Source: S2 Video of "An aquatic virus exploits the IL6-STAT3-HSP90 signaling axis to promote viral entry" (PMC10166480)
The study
Grass carp reovirus (GCRV) is a non-enveloped, double-stranded RNA virus that causes a temperature-dependent haemorrhagic disease in farmed carp. The authors study how temperature, host signalling and viral outer capsid proteins affect infection of fish cells.

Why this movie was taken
It is part of the work on what VP7, a major outer capsid protein of GCRV, does in host cells. CIK cells (a grass carp kidney line) were transiently transfected with a plasmid the caption calls pSDred-N1-VP7 (probably pDsRed-N1, a red fluorescent protein vector, carrying VP7; the main text calls the cells stably expressing). No virus is mentioned for this movie. Live imaging was on a Nikon confocal laser microscope system. Single panel: grey transmitted-light image of the cells with fluorescence overlaid in orange, presumably the tagged VP7. A companion movie, S1 Video, shows the empty vector. 171 frames; frame interval and total duration are not stated. Scale bar 20 µm.

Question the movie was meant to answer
Where does the VP7 signal appear in and among the cells over time, and how do the cells that carry it behave?

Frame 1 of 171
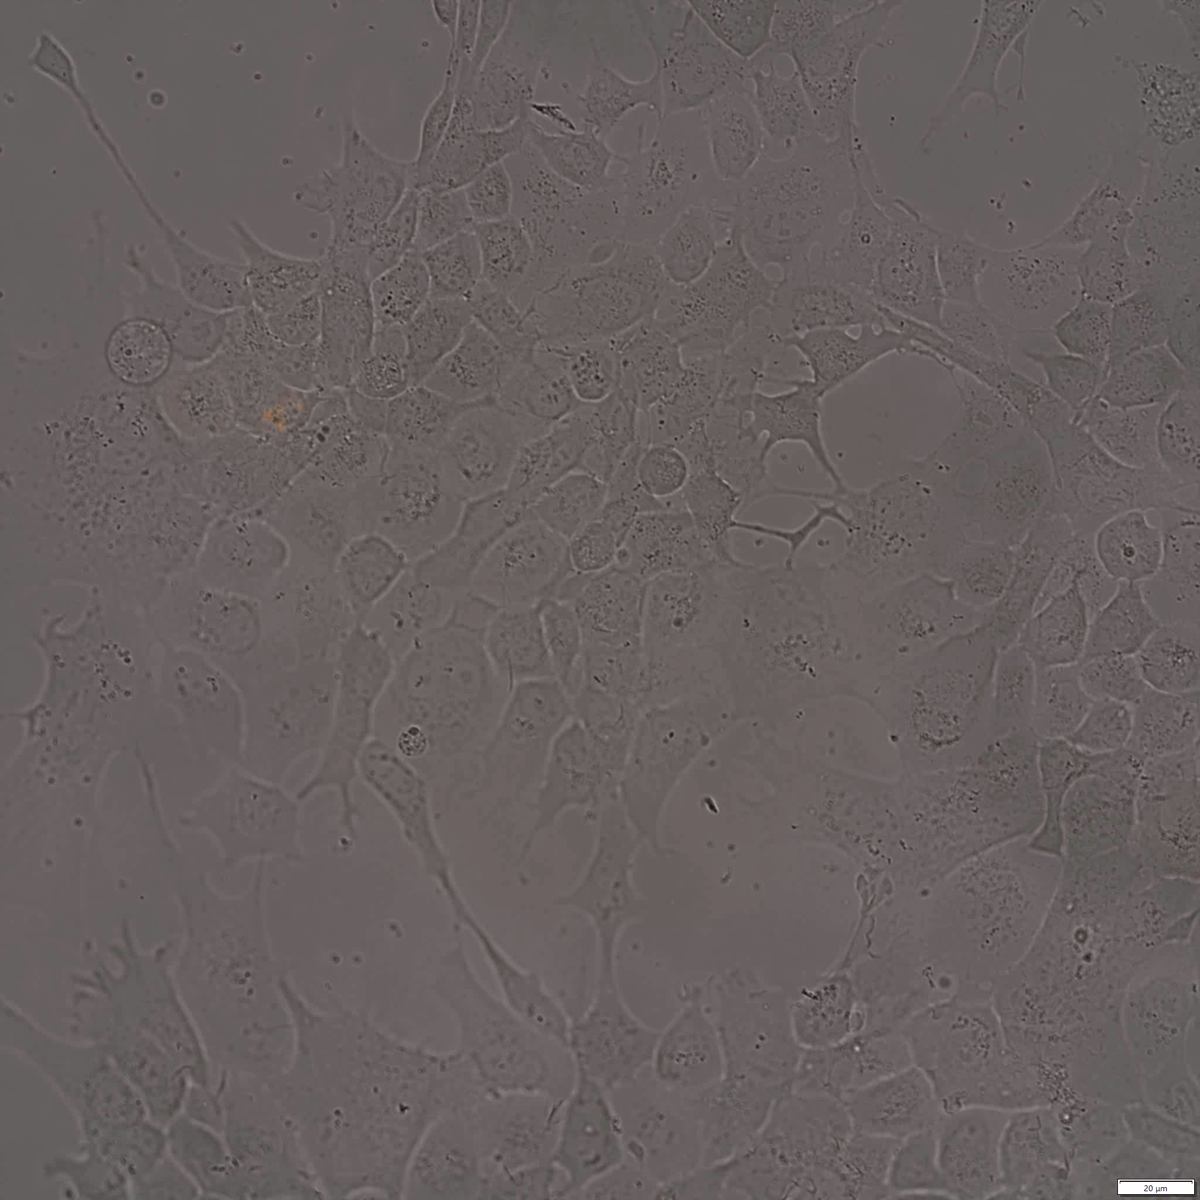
The system is a sheet of grass carp kidney (CIK) cells, a few of which have been made to produce one viral protein without any virus. In the virion, VP7 clamps and protects VP5, the protein that penetrates membranes, much as σ3 does in mammalian reoviruses (PMC9148132). Here a plasmid must reach a cell's nucleus and be transcribed before ribosomes in the cytoplasm make VP7, presumably fused to DsRed. The movie can therefore show where VP7 goes by itself and whether its host cell changes.

At the start, expression is sparse, as expected when few cells take up and express plasmid. One cell near the sheet's edge holds VP7 signal in a tight cluster of granules, and its neighbour has a much fainter, diffuse haze. The clustering could mean VP7 assemblies or delivery to endosomes or lysosomes. DsRed clumping alone is unlikely, because in the empty-vector movie the marker fills cells smoothly; but DsRed is a tetramer and could help cross-link VP7.

Most cells look healthy: they are spread and packed as polygons, while those bordering gaps stretch out long processes. The few rounded cells, including one near the expressing pair, carry no visible signal and could be dividing, loosely attached or dying, so rounding cannot yet be tied to VP7.

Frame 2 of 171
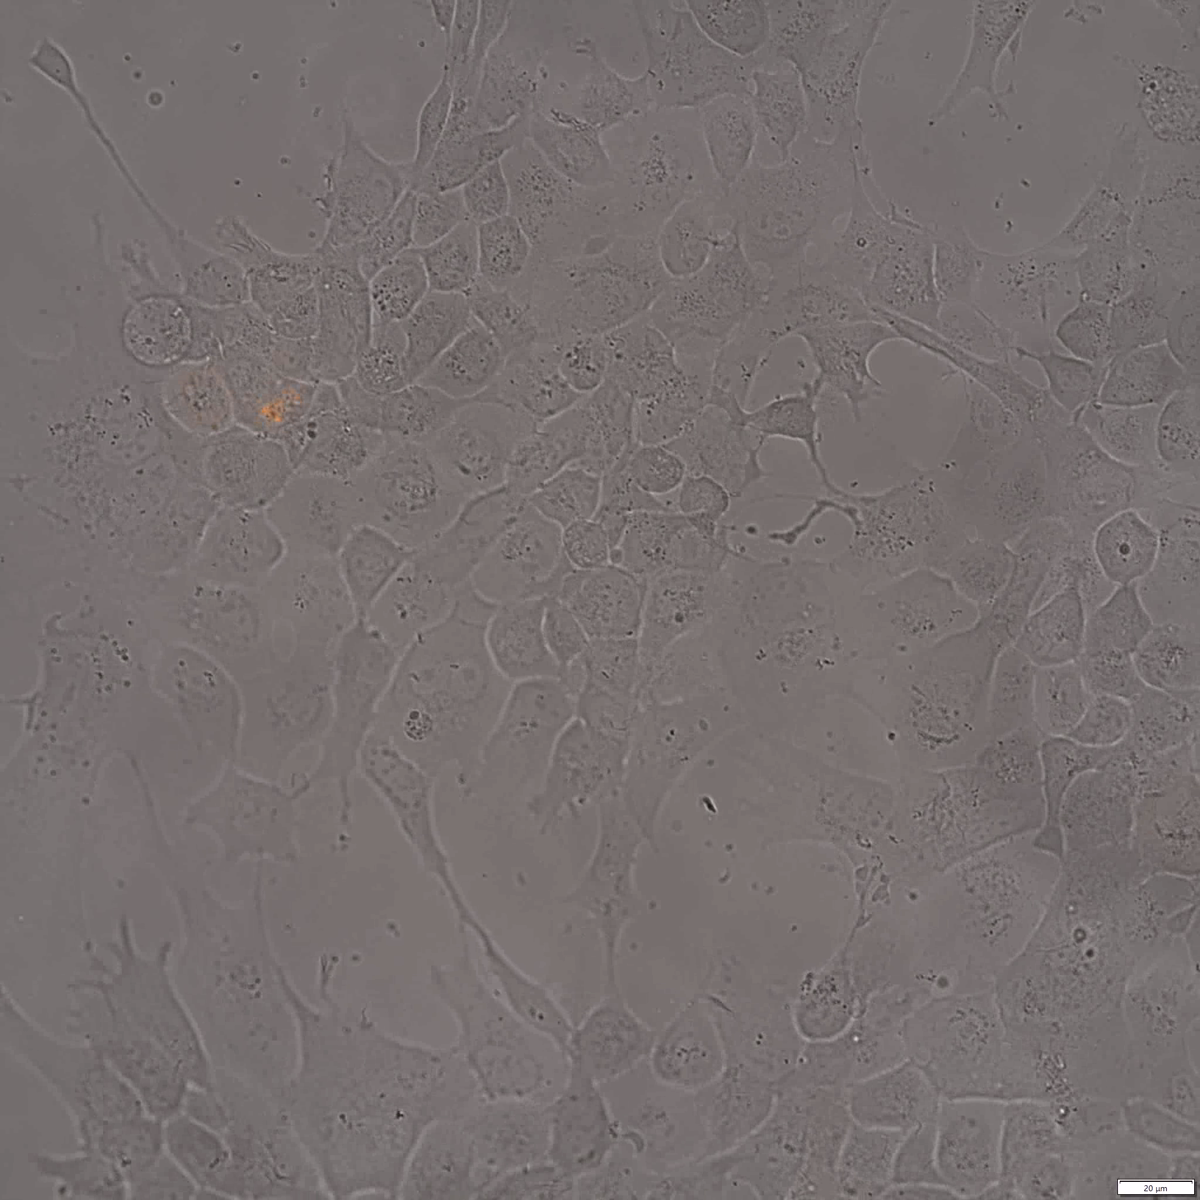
The two expressing cells probably contain more VP7 than before, as expected if the plasmid is still being transcribed and translated. In the first cell the granule cluster is brighter but still gathered to one side of the cell. Its neighbour, previously a faint haze, now has clear signal through much of its cytoplasm, with a few denser specks. The sheet has also come into sharper focus and the whole image is brighter, so some of this gain may be optical.

The two patterns could be stages of one process, with VP7 first spread through the cytoplasm and later collected into granules, or simply differences between cells. Following the neighbour will help separate these.

Neither expressing cell has rounded or detached. Unlabelled cells are active too: those bordering the gap have reshaped their branched processes, and one at the sheet's edge shows a ruffled margin, so motility here does not require detectable VP7. The rounded cell beside the pair remains round and unlabelled.

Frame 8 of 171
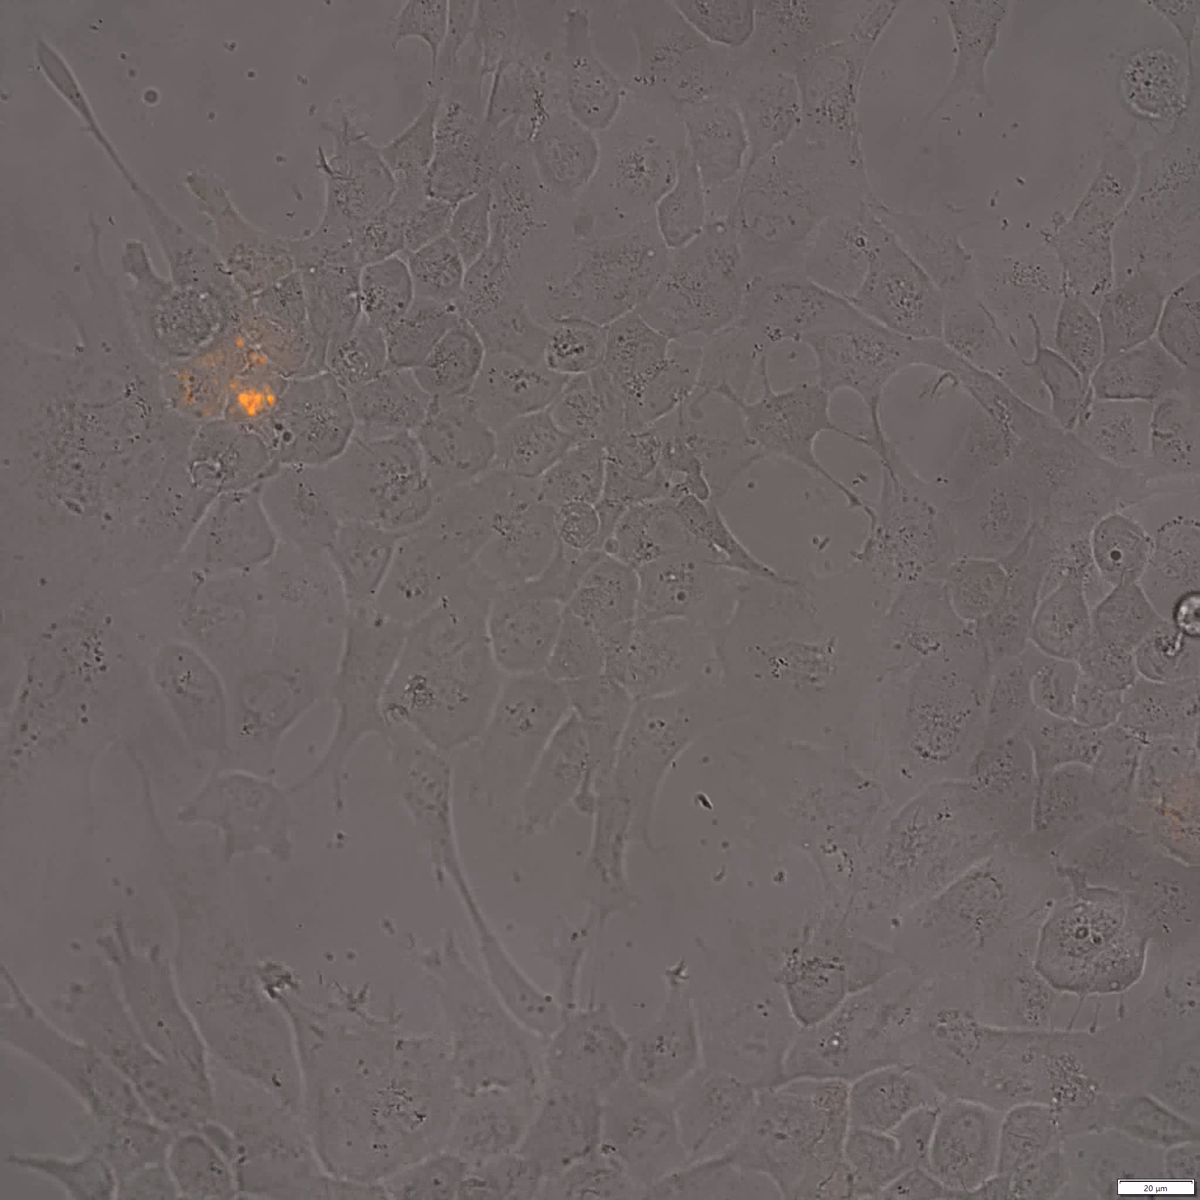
VP7 is building up in more cells, and as its level rises it collects into granules. In the first cell the cluster has brightened steadily and stayed compact. Its neighbour has gone from mostly diffuse signal to distinct granules, many along one side. Above them, one or probably two cells gained a haze that now reaches into a process at the sheet's edge, and bright specks followed where they adjoin the first cell. The transmitted-light image did not brighten, so accumulation is more likely than a brighter exposure. This order favours diffuse VP7 condensing or being delivered to vesicles over fixed differences between cells. The empty-vector marker stays diffuse at much higher signal, so DsRed clumping by itself would not explain it.

A distant cell at the far edge, very faint in the previous frame and overlooked in my notes, is now clearly labelled, which suggests independent plasmid expression. The cluster could be separately transfected cells, sisters sharing plasmid, or cells exchanging protein; the frames cannot decide.

The labelled cells remain attached, while unlabelled cells keep remodelling the gap.

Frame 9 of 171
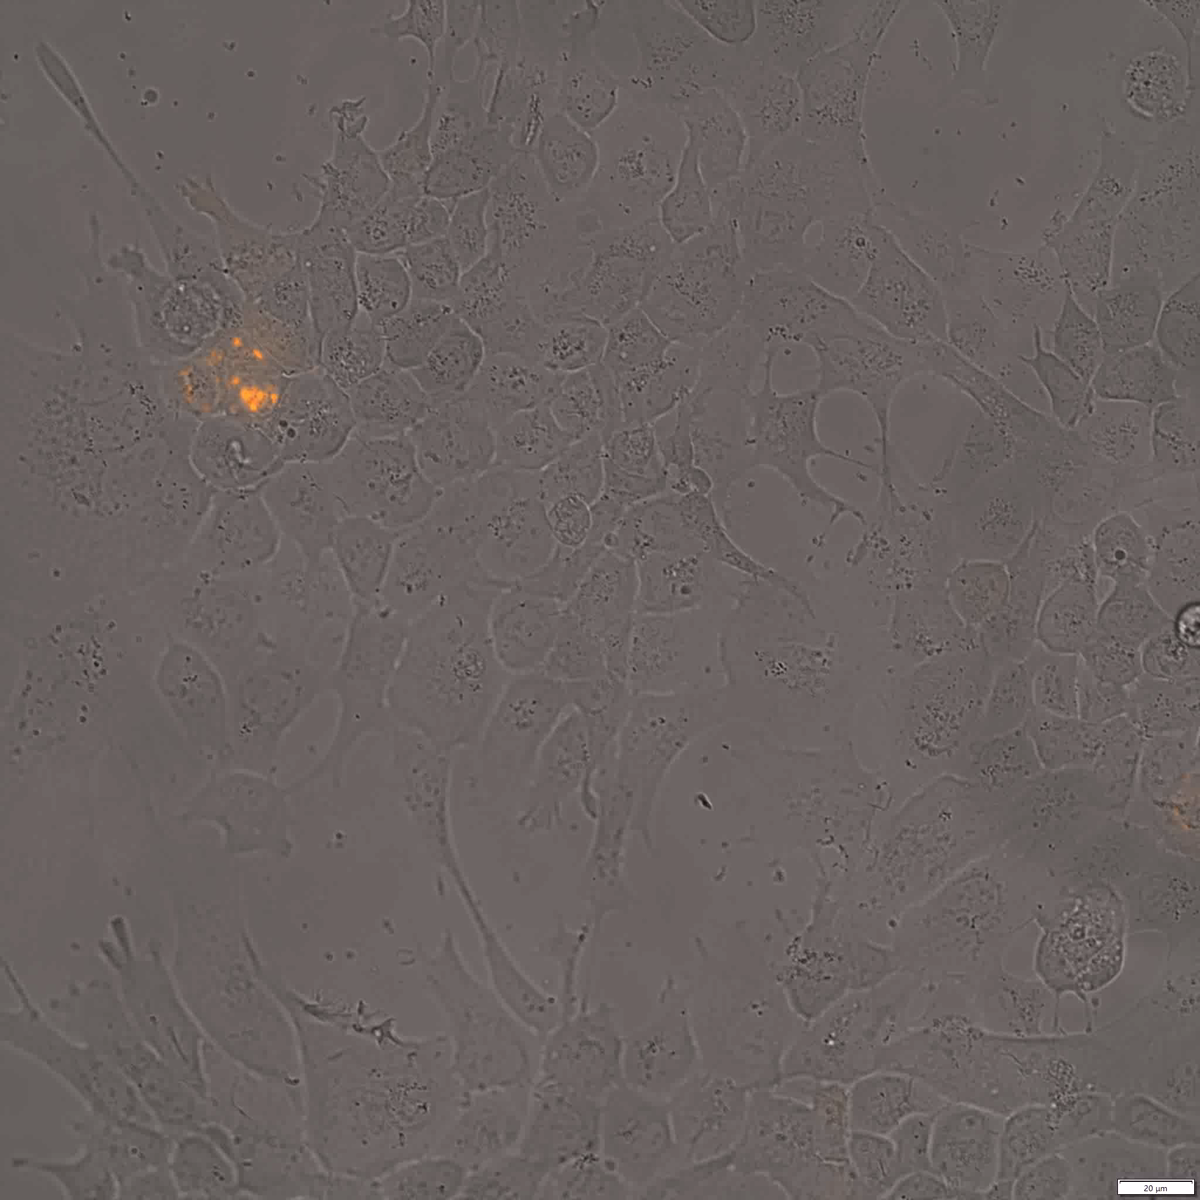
VP7 is being rearranged more than added in this interval: the granules near the compact cluster are now rounder, better separated and redistributed by a few micrometres, while the haze in the cells above changes little. Discrete, shifting bodies would fit protein carried in endosomes or lysosomes, or mobile assemblies that merge and grow. The cells are also changing shape, and single granules cannot be matched between frames, so directed transport is not shown. The distant labelled cell is sliding out through the edge of the field, so the narrower, patchier signal left in view is only weak evidence that its haze is gathering into granules.

The clearest shape change is in a large cell far from the main group with no detectable VP7. It has drawn in and thickened, leaving thin strands, probably retraction fibres, at its base. This could be rounding for mitosis or early detachment, and its granular contents do not decide which. Rounding therefore still does not track with VP7, and the labelled cells stay attached.

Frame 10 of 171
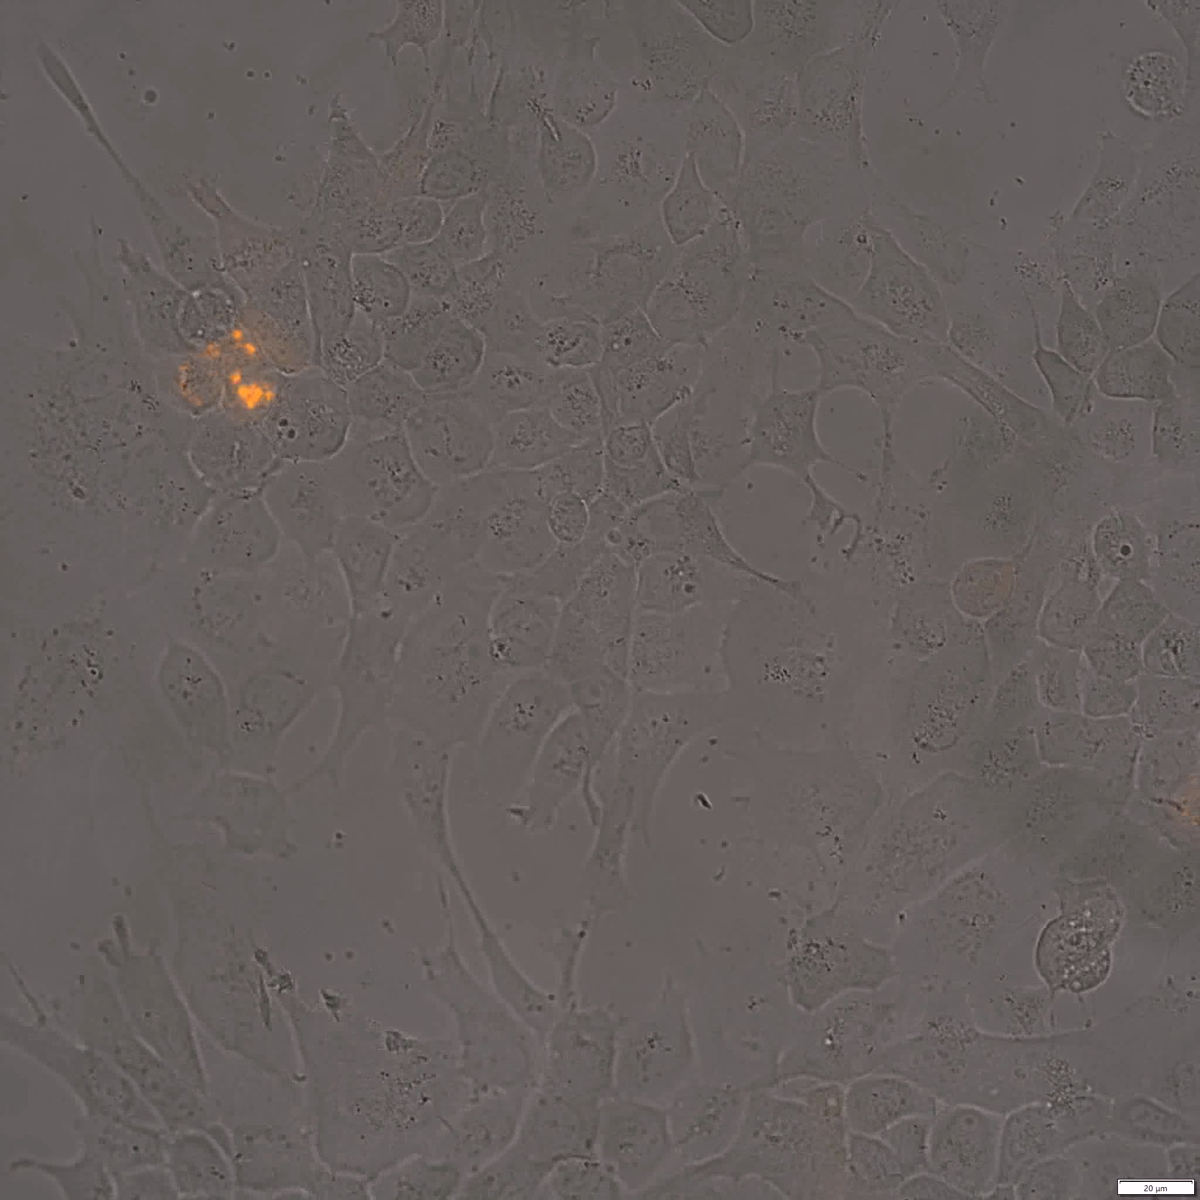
VP7 granules hold almost the same arrangement over this interval, so the rearrangement seen before was not continuous. That fits large, slow-moving bodies, such as protein aggregates or stalled endosomes and lysosomes, better than constant directed transport. A cell border is now visible between the compact cluster and the granules of the neighbour to its side, so these belong to separate cells, each with its own VP7.

A weak haze is now clearer in the process-bearing cell at the sheet's edge, and hinted at in a few scattered cells. This is probably early expression, though autofluorescence is possible at this level.

The large cell that had drawn in now has two lobes, one full of vesicle-like bodies and one smoother. Unequal contents suggest a large bleb in a stressed cell more than cytokinesis, but division is not excluded. The rounded cell beside the labelled group looks smaller, perhaps shrinking or slightly defocused. Neither shows convincing VP7 signal, while the granule-bearing cells remain attached.

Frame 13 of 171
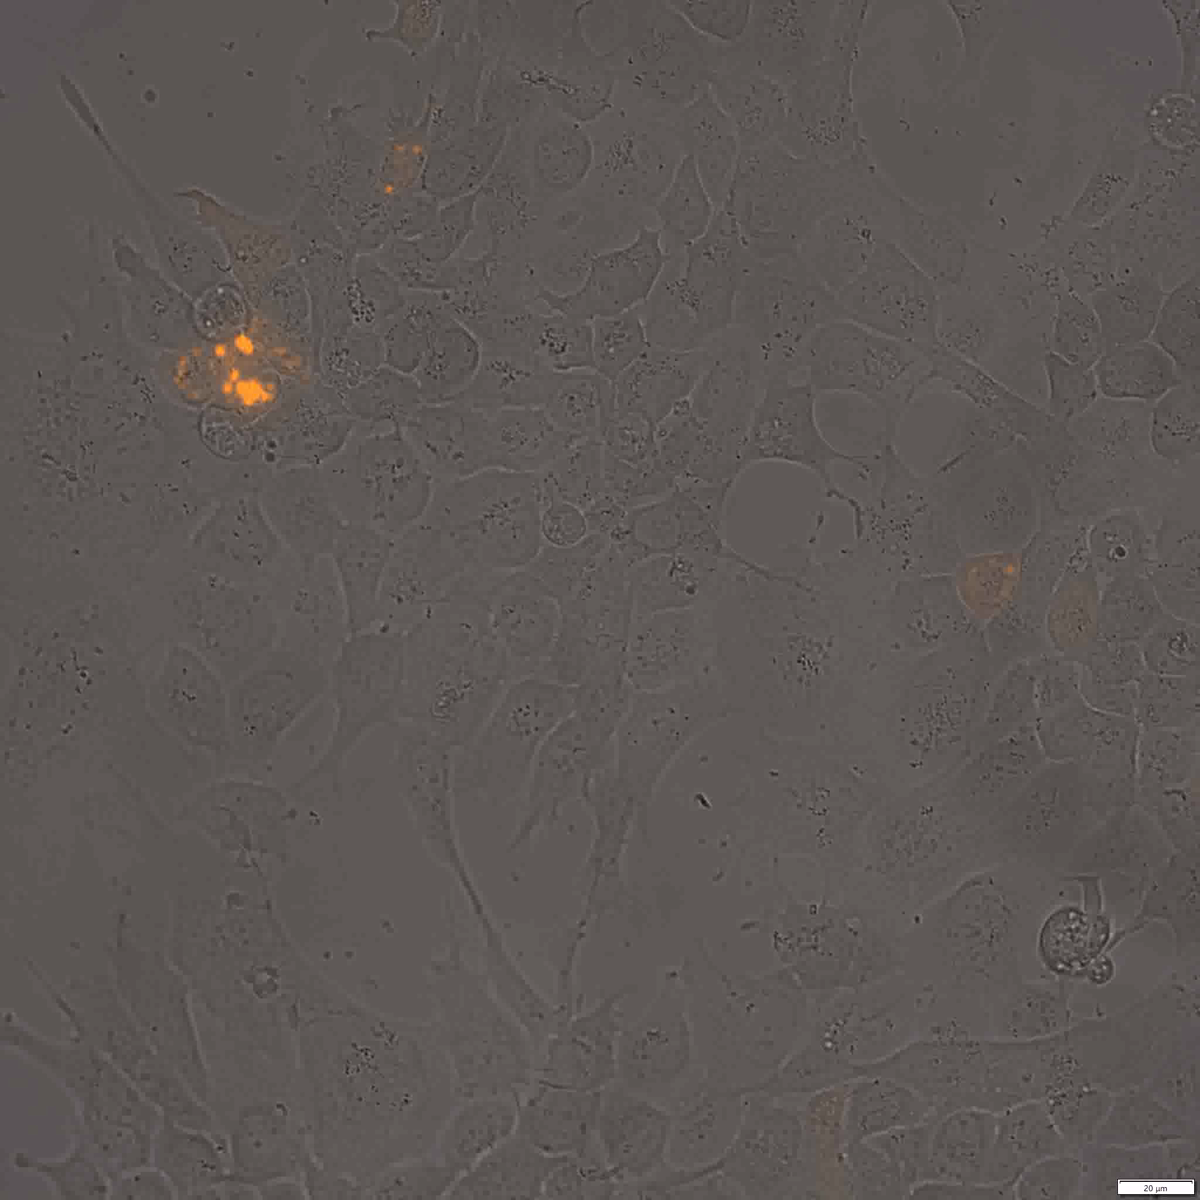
More cells are now making detectable VP7, and the step from diffuse protein to granules repeats away from the main group. In a cell higher in the sheet, haze comes first, then one granule, then three. Two neighbouring cells far across the sheet also brighten, one with specks at its margin. The scattered haze I thought might be autofluorescence is therefore mostly early expression. Because these cells are separate, cell-autonomous condensation or vesicle delivery explains the pattern better than spread from the first cell. VP7 must be involved, since the marker alone does not do this in the empty-vector movie.

In the main group, two granules become one larger body, suggesting fusion or close clustering, and patchy signal strengthens in the cell alongside.

An unlabelled cell touching this group has shrunk from a spread polygon into a small, rounded body. Elsewhere, the lobed cell became a single mass, then sprouted small blebs, favouring stress or death over cytokinesis. Neither shows VP7, so a toxic effect on expressing cells is still unsupported; one shrinking neighbour cannot establish a bystander effect.

